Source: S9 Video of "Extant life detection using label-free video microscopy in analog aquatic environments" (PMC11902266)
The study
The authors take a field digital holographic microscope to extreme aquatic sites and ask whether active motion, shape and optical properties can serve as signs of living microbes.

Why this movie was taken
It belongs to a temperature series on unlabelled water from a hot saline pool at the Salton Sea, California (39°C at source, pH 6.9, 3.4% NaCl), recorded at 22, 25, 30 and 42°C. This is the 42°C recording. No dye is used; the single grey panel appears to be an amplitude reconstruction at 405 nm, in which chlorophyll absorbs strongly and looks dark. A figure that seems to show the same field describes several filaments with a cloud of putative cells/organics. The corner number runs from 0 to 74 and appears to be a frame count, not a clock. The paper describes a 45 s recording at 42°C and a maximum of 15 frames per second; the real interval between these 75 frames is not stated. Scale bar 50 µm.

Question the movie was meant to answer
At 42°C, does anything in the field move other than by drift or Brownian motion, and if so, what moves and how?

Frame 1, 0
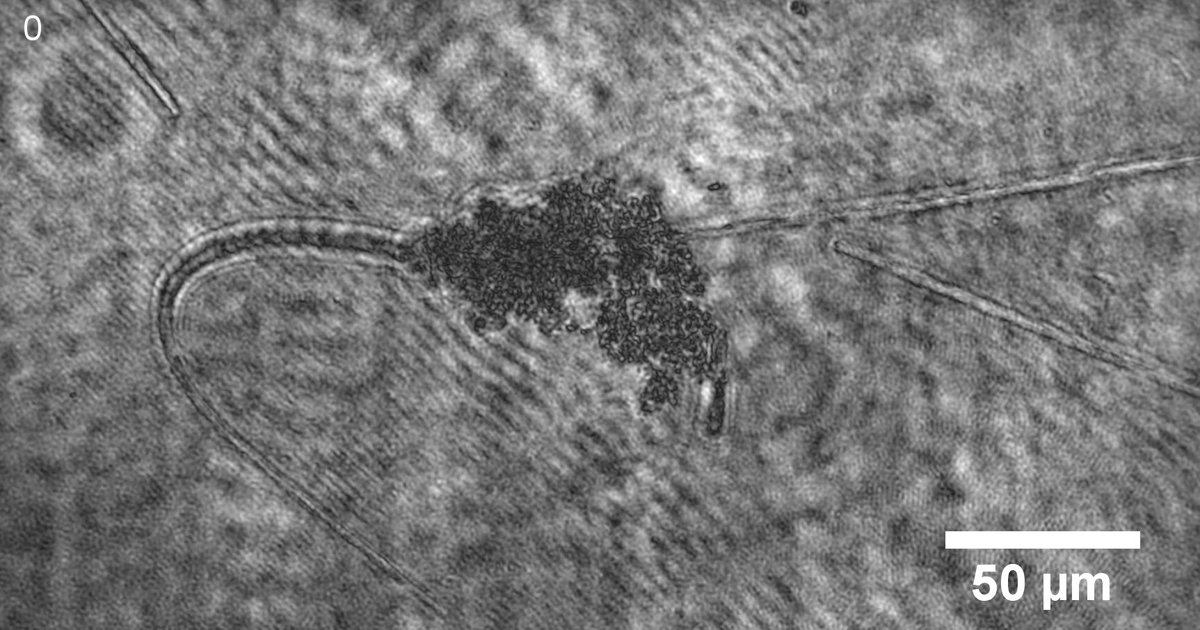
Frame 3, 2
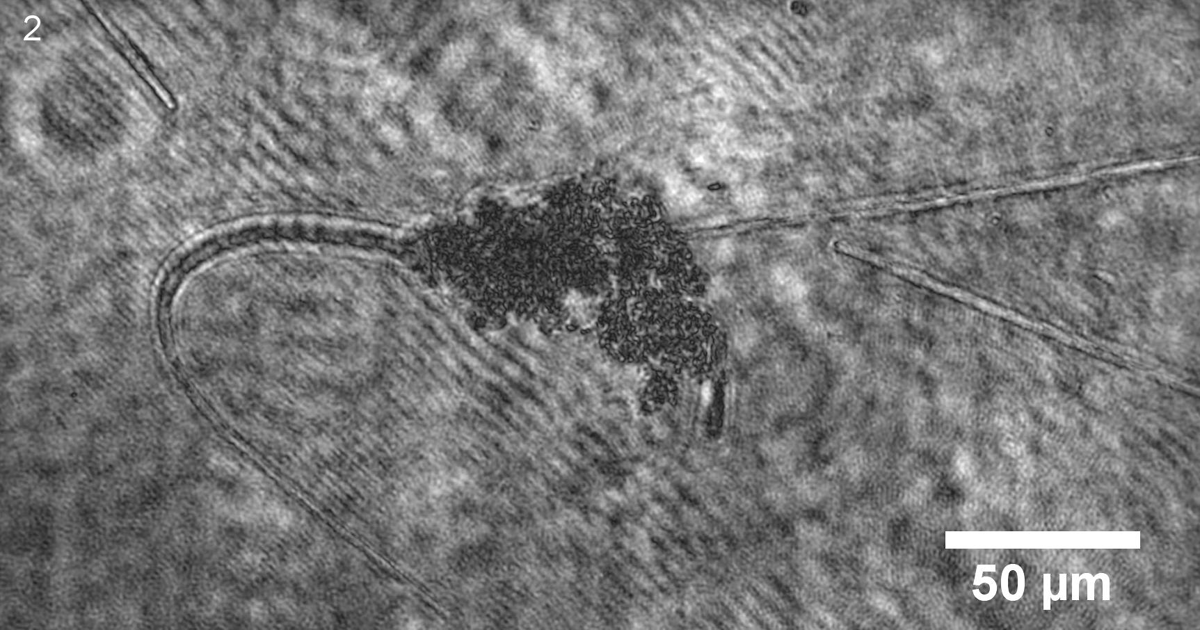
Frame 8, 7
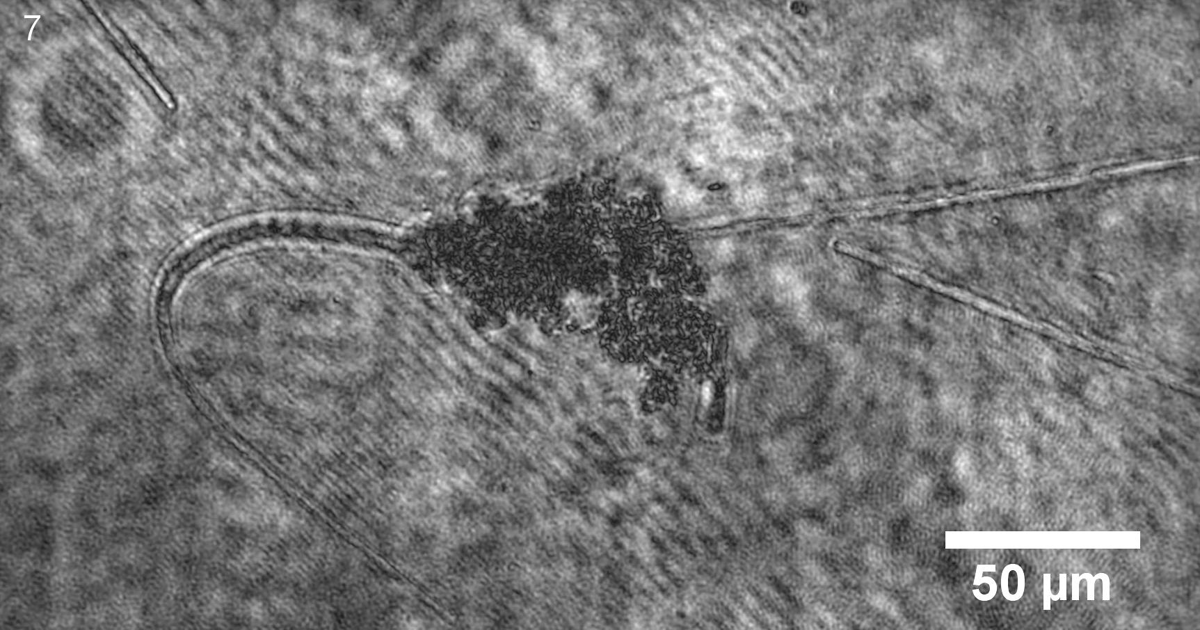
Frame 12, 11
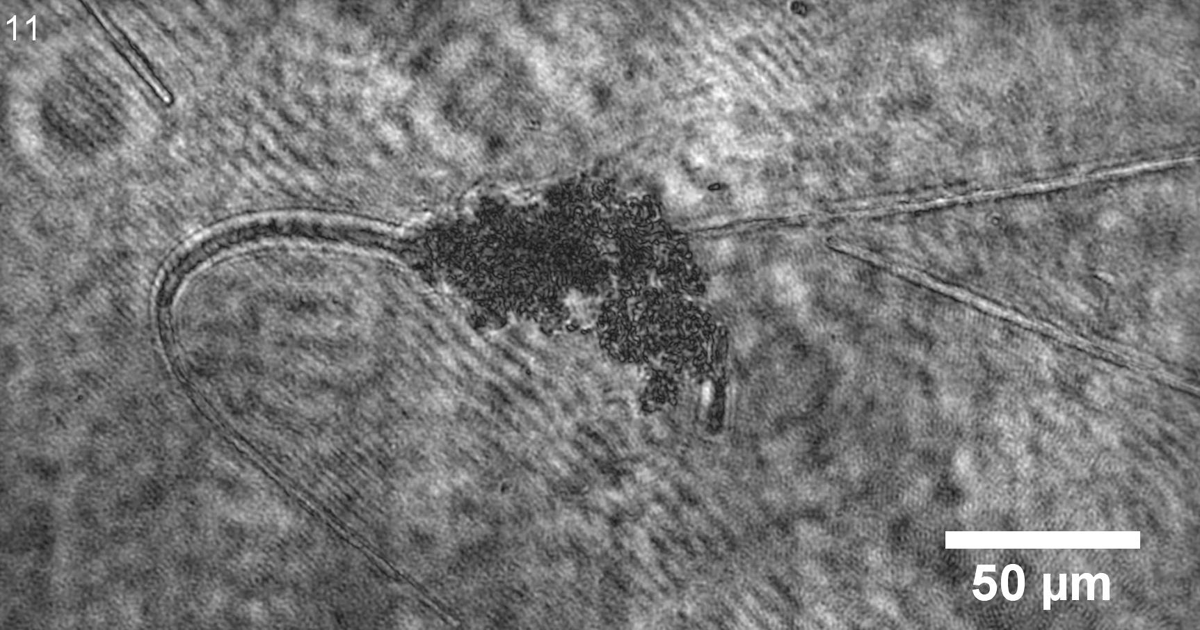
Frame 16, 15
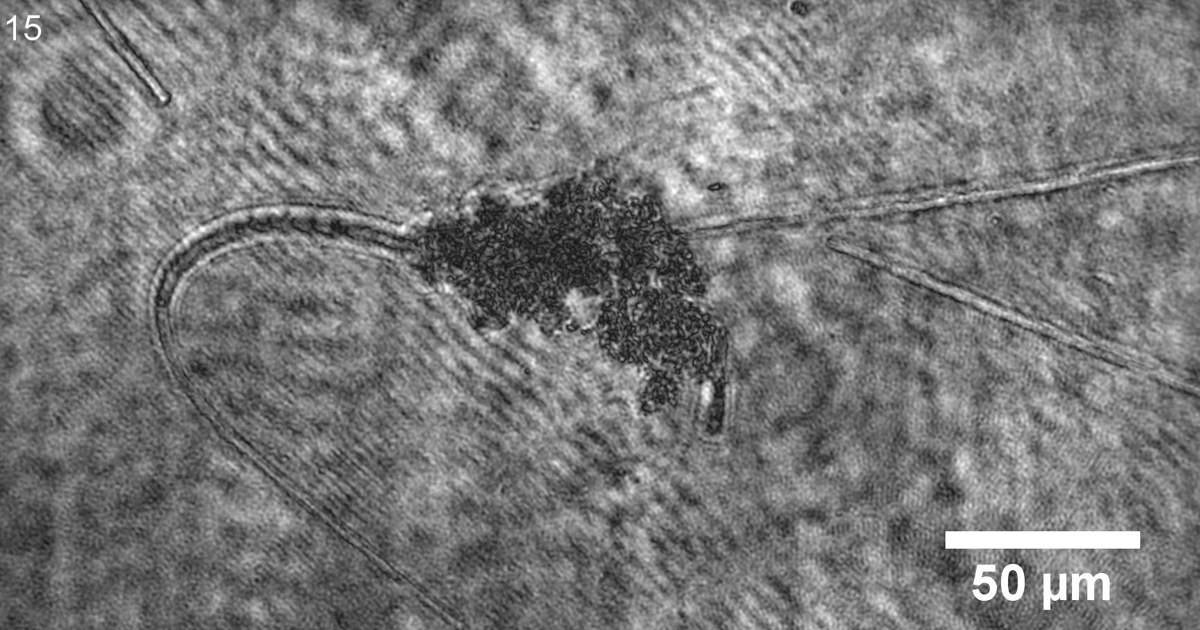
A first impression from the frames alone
The chain feeds into a loop whose far limb does not move, as if sliding and buckling behind a block or inside a sheath. Seen: bands move about 8 µm away from the clump and the arch and bend bow outward. The thin limb stays in place, and in the sharp frames from about clock 41 the core's blunt end stays within the same few micrometres of the bend. The fed length therefore seems to be stored locally as bulge. Inference: a dark living chain may be pushing within a thin, pale sheath, or against a stuck neighbour, and buckling under its own thrust. Established: many filamentous cyanobacteria make sheaths that they can glide out of, and gliding filaments can buckle when blocked. If so, the loop's shape carries information about propulsive force and stiffness. Focus changes at the core end are the main weakness.

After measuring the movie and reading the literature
Filament loop bows; feeding or sheath unproven
At 42°C one looped microbial filament bows outward while its far arm keeps its sideways position, but the bands inside it do not advance as far as the loop lengthens and may be partly fixed background stripes, so pushing from behind, or sliding in a sheath, is not shown.

One filament loop, in one movie, changes shape. Depth, true length and sliding of the far limb could not be tested, because the holograms were not available to refocus.

What is seen: the clump stays within 0.3 µm, while the arch rises about 6.7 µm, mostly early, and the bend bulges 5.8 µm outward to the end. The far limb holds its sideways position. The in-plane loop grows from 112 to 128 µm, on a track that holds the limb fixed. This part of the reader's account stands.

The claim that fed length is stored as bulge does not. Bands shift 5.1 µm near the clump and 10.4 µm at the bend, below 16 µm at 8 of 8 stations; in the second half they advance 0.8 to 1.9 µm at stations 70 to 160 while the loop gains about 7 µm. A synthetic filament fed by the full loop growth fitted badly on 4 of 4 backgrounds.

Nor are bands a clean marker. Fixed stripes cross the field at 42 to 44°. A featureless synthetic filament moved along the measured outlines shows false travel of 1.9 to 6.1 µm near the clump and 8.3 to 10.2 µm at the last bend station. But my first reading was too strong. An early feed of about 6 µm fits the near-clump bands better than stripes alone (0.40 to 0.80 against 0.90 to 1.62 µm error), though it was shaped on those data; stripes alone fit the bend better, and overall they tie. A simple stripe calculation also lost to a uniform feed. A partial feed is therefore open.

The sheath is untested and has no direct support. In the 22°C movie one filament, of one measured, narrows from 6.8 to 3.4 µm, as a change of focus would give (cause inferred). It keeps a dark core as it narrows, so this does not fully explain why the thin limb is pale. A figure in the paper appears to show a blurred, banded filament joined to a sharp thin one. Sliding of the limb along itself cannot be seen, as it carries no texture above background.

My view is sideways and depth bending of a filament held at two places, with little or partial feed, at 55%; partial feed with buckling 25%; the full account 5%. The paper already reports and plots the bending. Buckling of blocked gliding filaments, and loops when ends lose coordination, are published. What is left as new is a set of measurements on one loop. Its shape should not be used to infer force until the deposited holograms are refocused.

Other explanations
A. Partial feed of about 5 to 6 µm, mostly early, with buckling against a held limb: 25%. For: bow, fixed limb, near-clump fit. Against: second-half band advance near the clump 0.8 to 1.9 µm against 7.0 to 7.6 µm of growth; bend stations fit worse. Needs extra length from tilt or the limb.
B. Full feed stored as bulge, as the reader wrote: about 5%. Against: 4 of 4 background offsets.
C. Living chain sliding in a pale sheath: 3 to 5%. For: blunt core end, and the limb really is paler than S6 focus change explains. Against: no sheath wall identified; sliding alone would not bow the loop. Not tested by stain.
D. Far limb slides back into the loop: 5 to 10%; no axial marks, untested.
E. Rigid tilt alone: needs about 29°; part of the best explanation, not separable.
F. Stage drift: rejected by background and clump. Local flow on the free arch: not excluded.
G. Second thin filament arriving at the bend: appears after bowing starts, so not the first trigger; a later role is untested.

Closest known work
Nearest: PMC11902266 (source, opened): same loop bowing, plotted; no mechanism. Left as new: only the numbers here (in-plane growth 16 µm, still far limb, band shift smaller than growth).
PMC11178357 (opened, passages): gliding cyanobacteria self-buckle on an obstacle, critical length about 150 to 160 µm. Same: proposed physics. Differs: known species, surface-confined, obstacle known.
PMC12286601 (opened, passages): filaments buckle into loops and plectonemes when ends lose coordination; slime tube stays fixed as the filament moves. Differs: almost all of 61 cases exceed 400 µm, both ends tracked.
PMC12956854, PMC9326267, PMC4561352: abstracts in search results only.

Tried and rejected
Frame-to-frame correlation (about 0.97) as proof of real bands: a featureless synthetic filament scores 0.98 to 0.99. Positive controls at low contrast failed to return the 8 µm put in (2.9 to 9.0 µm, not uniform); at matched contrast 5.1 to 7.8 µm. Those controls fed linearly in time, so the near-clump stop did not exclude an early feed; I had over-read this and ran a front-loaded control. Still material bands, no feed: rmse 3.3 to 4.3, rejected. Fringe-only null needs raised contrast (power 2.5) to reach real band strength; unraised rms is 4.4 against 12.8. First centreline jumped in the limb, replaced in a check. Flank spacing on the loop saturated at the strip edge; S6 gave one failed reading (7.8 µm at index 60), and its upper part stayed 7.5 to 7.8 µm, probably set by a neighbour.

